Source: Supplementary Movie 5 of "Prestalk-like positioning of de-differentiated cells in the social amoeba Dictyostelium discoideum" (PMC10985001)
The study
Starving Dictyostelium cells aggregate and build a fruiting body of spores and stalk. The authors mechanically dissociate slug-stage AX4 cells, refeed some of them with bacteria (E. coli B/r), wash them, mix them with cells that were not refed, and follow both groups as the mixture develops again on non-nutrient agar.

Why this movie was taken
It looks at the base of a fruiting body late in development, 7 h after plating. The condition is RF5+NF: cells refed for 5 h mixed with non-refed cells (standard mix 15:85). The strain used carries prestalk (ecmAO-RFP) and prespore (pspA-GFP) markers, but the frames supplied are a single greyscale view with no marker colours; the imaging mode is not stated and looks like transmitted light. One frame every 10 s for 7 min; printed clock in min:sec. Scale bar 50 µm.

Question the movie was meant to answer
What is present around the base of the fruiting body at this stage, and what, if anything, do cells there do over several minutes?

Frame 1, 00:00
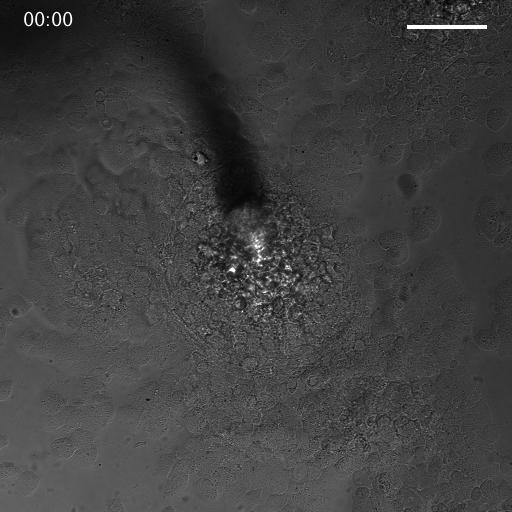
A Dictyostelium fruiting body is a division of labour: prespore cells become dormant spores carried aloft, while prestalk cells vacuolate, wall themselves in cellulose and die to form the stalk and the basal disc that anchors it. Slug cells that are dissociated normally keep a memory of their fate and rebuild quickly, but food pushes them back toward growth. Here a minority refed for 5 h must redevelop alongside non-refed partners, and the experiment asks whether every cell joins the fruiting body or some remain outside it as amoebae.

At 7 h, the mixture has already culminated, at least here: a dark, out-of-focus column, most likely the stalk, rises from a coarse, strongly refractile mass about 70 µm across. That texture would suit the walled, vacuolated cells of a basal disc, though cells piled against the base could also contribute. Beyond it the substrate is not empty. Faint, granular, rounded outlines, many some 15–20 µm wide, resemble amoebae flattened on or under the agar, and other crowded patches lie farther out.

One still cannot tell living cells from dead ones or debris, and without marker signal neither refed origin nor prestalk or prespore fate can be assigned. Crawling or shape change over the coming minutes would identify live, unincorporated amoebae.

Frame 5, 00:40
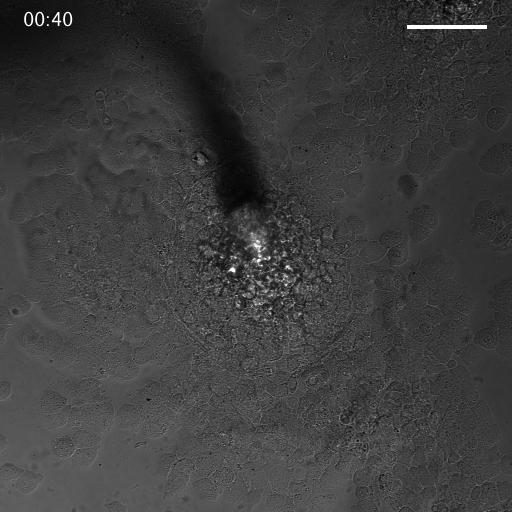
Some of the flattened cells outside the fruiting body are probably alive. Over 40 s, two overlapping cells well away from the base, one of them rounded at first, draw together into a single elongated outline whose outer edge creeps forward by about 2–3 µm. In the sparse area beside the base, cell margins grow more distinct while a dark, compact cell there keeps its place. Cell contours in the crowded patch farther out also rearrange. Reshaping this fast, in different ways from cell to cell, fits amoebae remodelling their actin cortex and extending thin pseudopods, rather than dead cells or debris. Sharper focus could account for part of it, as many outlines become clearer together, so net crawling is not yet shown.

The base itself barely changes: the column holds its position, and the brightest refractile spots stay in register. That stillness suits an anchored stalk with walled basal-disc cells, though living cells around its edge could still be moving. Why active cells remain outside is open; they may have missed aggregation or dropped off later, and their refed or non-refed origin remains unknown.

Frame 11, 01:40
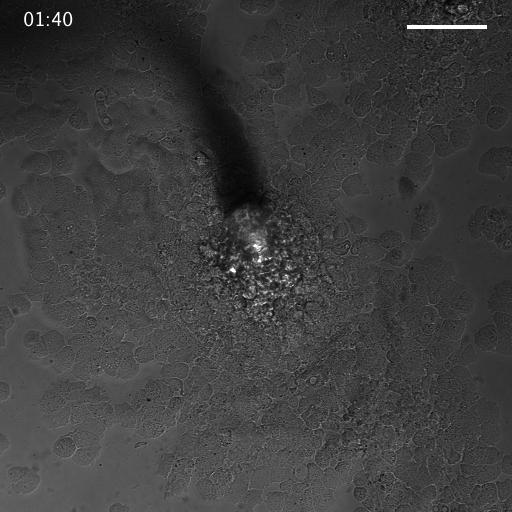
The loose cells keep remodelling their edges but mostly stay where they are, typically within about 1 µm over the minute, which looks more like local, undirected motility than streaming toward the fruiting body. The clearest movement is an edge. In the sparse area beside the base, a cell group spreads a broad, thin sheet over bare substrate, its margin advancing roughly 6–7 µm until it reaches a dark, compact cell. The overlapping cells that had elongated are rounder again: the leading tip withdraws by 2–3 µm, and the trailing end draws in from the field's edge. At the opposite side of the field, a broad outline has become a more deeply lobed cluster. Aggregating Dictyostelium cells typically crawl several micrometres per minute in a shared direction; no such common heading is evident here.

Many more contours are now readable around the base, but focus has probably shifted toward the agar surface, so these cells need not have just arrived. They do show that the base sits within an extensive population of spread cells. The stalk and its brightest refractile spots remain fixed, consistent with a finished anchor. Whether the surrounding cells are refed remains untested without marker or lineage signal.

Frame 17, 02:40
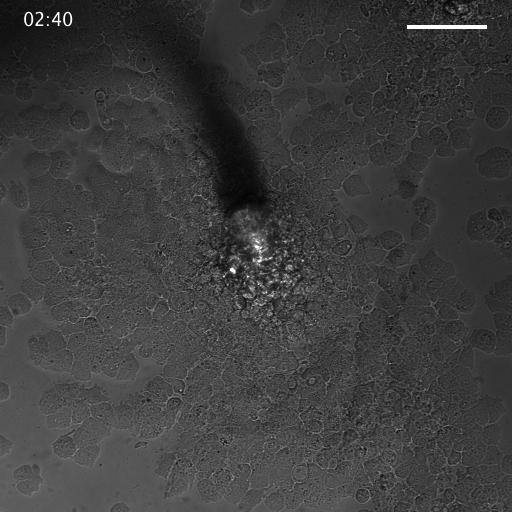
The cells outside the fruiting body keep reshaping locally, without streaming toward the base. In the sparse area beside the base, the thin sheet that had reached the compact cell is already being withdrawn: its margin gains another 1–2 µm until about 02:10, then falls back by about 6 µm by 02:40. Advance followed by retreat, with no cell body following, looks like a probing lamella rather than the start of migration. The outlying overlapping pair breaks into several lobes, and a cleft marks the border between its two members, so its changes are partly cells sliding over one another. A nearby pair goes from smooth to angular, with pointed corners, and a cell beside the base also turns from rounded to angular. Such corners would fit actin-driven protrusions pulling against substrate or neighbour adhesions, though this is inferred from shape alone.

Most recognisable cells end the minute within a fraction of their own diameter of where they began. Polygonal borders sharpen across much of the carpet, but focus is still changing, so this does not show new cell contacts. The stalk and the brightest parts of the base stay put, whereas smaller textures at the base's margin vary too much with focus to show cells joining or leaving.

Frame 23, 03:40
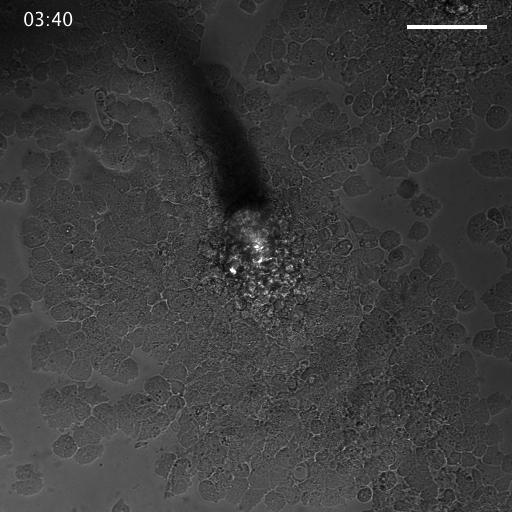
The loose amoebae are now pulling in edges and loosening contacts as well as extending, so their adhesions turn over within about a minute. In the sparse area beside the base, the group finishes withdrawing its sheet: the margin is back near its starting line by about 03:00, and the last lobe shifts away from about 03:20. The compact cell it had touched stays where it was as a separate disc, with about 2–3 µm of clear substrate above it. The two cells just below, which had shared a border, also part. Across the field, the pair that had grown pointed corners loses them and rounds up, so those protrusions were short-lived. Meanwhile, near the field's edge, a broad outline stretches, its front edge advancing about 3–4 µm in the direction of the fruiting body, and shows an internal border, so it is probably two cells pressed end to end.

Opposite changes in different cells are hard to explain by focus alone, and strengthen the case that these cells are alive. Probably, local actin assembly pushes margins out while myosin II contraction retracts them. One advancing edge is not a shared heading toward the base, and the stalk and brightest refractile material stay fixed, so nothing here indicates recruitment into the fruiting body.

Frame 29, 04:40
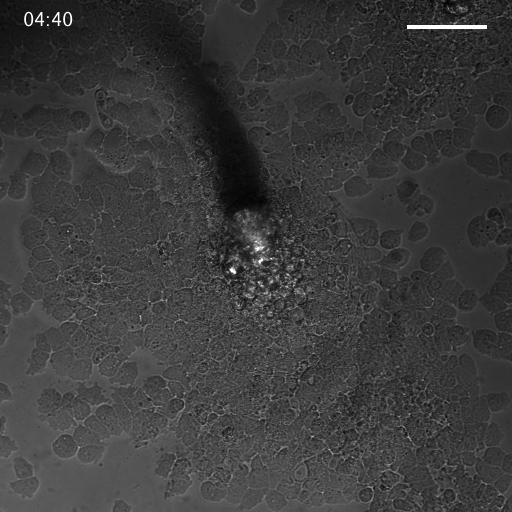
The loose cells are making contacts as well as breaking them, still without heading together for the fruiting body. In the sparse area beside the base, the compact cell that had separated now abuts its lower neighbour: the gap closes as the lower cell shifts by roughly 3–4 µm, well under a cell diameter. Nearby, an angular cell becomes oval and another loses its pointed top, so edges are retracting here. At the field's edge, the front cell of the end-to-end pair gains about another 3 µm in the direction of the fruiting body, a slow crawl that its neighbours do not share. On the opposite side, the margin of a cell group becomes scalloped and spiky, and the lobed pair farther out resolves into two angular cells. Across the stalk from the sparse area, a branched cleft in the carpet narrows to a small star-shaped gap, probably where neighbours stay tethered at points.

This mixture suits weak, short-lived adhesions and cell-by-cell actin and myosin activity better than coordinated chemotaxis, though neither molecule is imaged. The stalk and brightest basal material hold still; the finer grain beside them changes, but focus may explain that, so recruitment remains unsupported.

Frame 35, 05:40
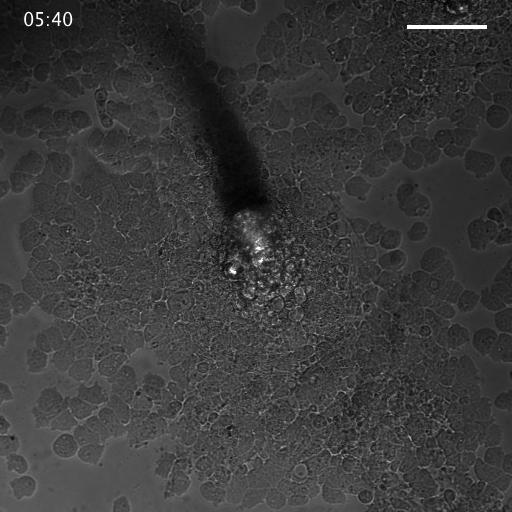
The amoebae outside the fruiting body keep trading contacts, with no shared heading. In the sparse area beside the base, the two neighbours that had just met now press into one lobed outline, and the cell below them rounds up. At the field's edge, the end-to-end pair parts soon after 05:00, leaving a gap of about 4 µm, and its front cell meets the group ahead of it. On the opposite side, the outlying angular pair also pulls apart: the upper member, still lobed, shifts by about 3–4 µm away from its partner and toward a cell at the field's edge, while the other keeps its place and loses most of its corners. The star-shaped gap across the stalk is no longer visible, probably because its neighbours spread back over it, but a chain of new clefts opens close by. By contrast, a larger clearing below the base persists, and a three-way junction nearer the base holds, so not all contacts turn over this quickly.

At the lower margin of the basal mass, rounded outlines about 7–9 µm wide are clearer. They could be vacuolated basal-disc cells or rounded amoebae against it; focus may have revealed them, so they need not be new arrivals. The brightest material and lower stalk remain fixed, as expected of a finished anchor.

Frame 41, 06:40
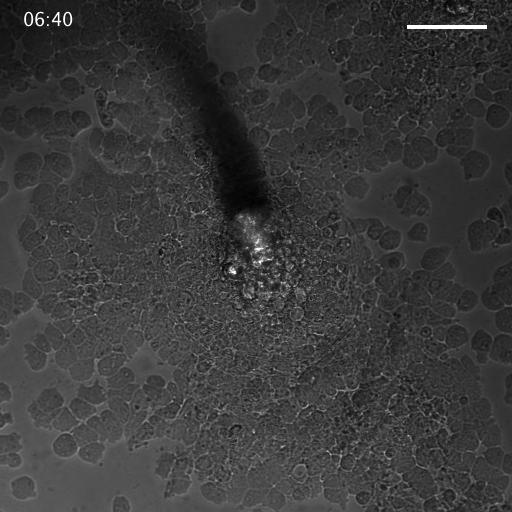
The living amoebae outside the fruiting body keep reshaping and trading contacts without joining it. In the sparse area beside the base, the lobed pair stays together but roughens at its edge, while the recently rounded cell below it becomes pointed. At the field's edge, the crawling cell draws in its rear, so the gap behind it widens from about 4 to 9 µm. On the opposite side, a ruffled cell beside the persistent clearing contracts over about 40 s into a smooth oval pressed against a neighbour. Farther out, the lobed cell that had left its partner now abuts the cell at the field's edge and rounds up, exchanging one contact for another. Across the stalk, the chain of clefts closes into a ring around one cell, probably as that cell rounds up. Fine spikes at the clearing's margin could be filopodia or retraction fibres left attached as edges withdraw.

Several rounded outlines at the base's lower margin stay in place, which favours settled basal-disc cells over crawling amoebae, though resting cells remain possible. The stalk also holds still. Thus a finished anchor sits among motile cells that are not streaming. Refeeding may have left some cells out of step with development, but only lineage labelling could show whether these are refed.

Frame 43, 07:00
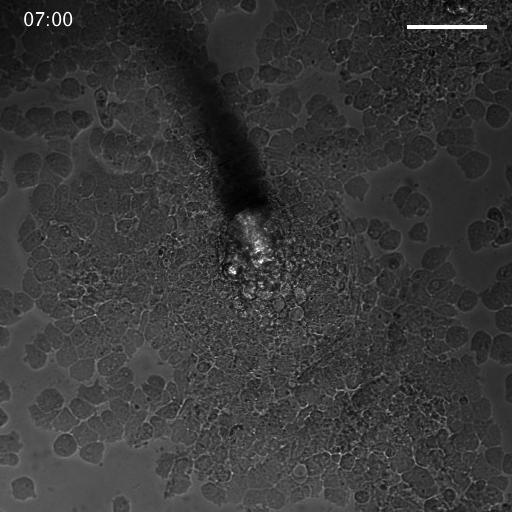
The amoebae around the base are still remodelling individually, at the same pace as before. In the sparse area, an already polygonal cell at the edge of the carpet sprouts two small points within 10 s, then draws one out into open substrate. The lobed pair farther out smooths its ragged margin, and the border between its two members becomes plain, so they have probably stayed separate cells pressed together rather than fused. The pointed cell below them keeps its place.

Faint parallel lines in the carpet beside the base are unchanged; they may be collapsed slime sheath or wrinkled agar. The refractile core and rounded basal outlines hold position.

Over 7 min, then, live, spread amoebae surround a stationary base. One crawled in the direction of the fruiting body, its front covering about 15 µm, and another moved away, but as a population they show no net approach. I called that base a finished anchor, but stillness over minutes cannot prove that construction is over. Nor does this view reveal whether the outside cells are refed, or whether they would aggregate later.

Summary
In a Dictyostelium fruiting body, a dead, cellulose-walled stalk and basal disc normally support the spores, and in normal development most aggregated cells take one of these fates. Here the stalk and a refractile base, probably basal-disc material, hold position throughout, while an extensive population of spread amoebae surrounds them. From 00:40, individual amoebae extend, retract and round up. Beside the base, a cell group spreads a thin sheet up to a compact cell and takes it back by about 03:00; that cell is free by 03:40, touches its lower neighbour at 04:40 and presses against it at 05:40. So some contacts turn over within a minute or two, while a few junctions persist for longer. From 02:40 to 07:00 contours in the outer carpet typically shift 1–2 µm, with inward and outward shifts about equally common. A few cells do crawl: one at the field's edge advances its front about 15 µm in the direction of the fruiting body, mostly after 02:40 at about 3 µm per minute, and another leaves its partner and moves away. Probably each cell's actin and myosin act locally, without the shared guidance of a chemotactic stream. At 07:00 the cells are still remodelling, and no recognisable cell has been seen to join or leave the base. Focus on the carpet improved through most of the sequence, so cells that became visible need not have arrived then.

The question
The movie answers this partly. It shows clearly that many amoebae lie outside the fruiting body and that at least some are alive: the sheet that advances and retreats between 00:50 and 03:00, the contact turnover at 03:40–06:40 and the crawling cell are hard to attribute to focus. Over 7 min most of these cells reshape in place, make and break contacts, and as a population show no net approach to the base. Rounded outlines at its lower margin keep their places from 05:40 to 07:00, as settled basal-disc cells would. The movie does not show whether the outside cells are refed, what fate they carry, why they were left out, or whether they would aggregate later. In the study's movie of a wholly non-refed mixture (Supplementary Movie 3), cells also remain on the substrate around the base, so their presence alone cannot be credited to refeeding.

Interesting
First, the coarse refractile zone narrows from about 70 µm at 00:00 to about 55 µm by 05:40, then holds, although its bright core stays put. Cells piled on the base may be spreading outward, but the focus shift is the likelier cause, since the carpet sharpens over the same minutes. My confidence is low; z-stacks with a membrane label would decide.

Second, a rod-like body, roughly 25 by 8 µm with a round inclusion at each end, stays fixed between the stalk and the field's edge. Its ends are visible from 00:00 and its whole outline from about 01:40, while cells around it reshape. It could be a stray walled stalk cell or a sheath fragment. I am confident that it is immobile but unsure of its identity; calcofluor for cellulose plus a viability dye would test this.

Third, the amoebae touch extensively yet do not stream. They might lack cAMP relay or developmental adhesion, perhaps after de-differentiating, or might simply be between signals. They could also be ordinary loners: unaggregated cells occur without refeeding and can stay viable for days (PMC7081983). The absence of streaming is clear only over 7 min. Lineage-labelled refed cells compared with a non-refed mixture, a cAMP reporter, adhesion-protein staining and hours of imaging would separate these possibilities.

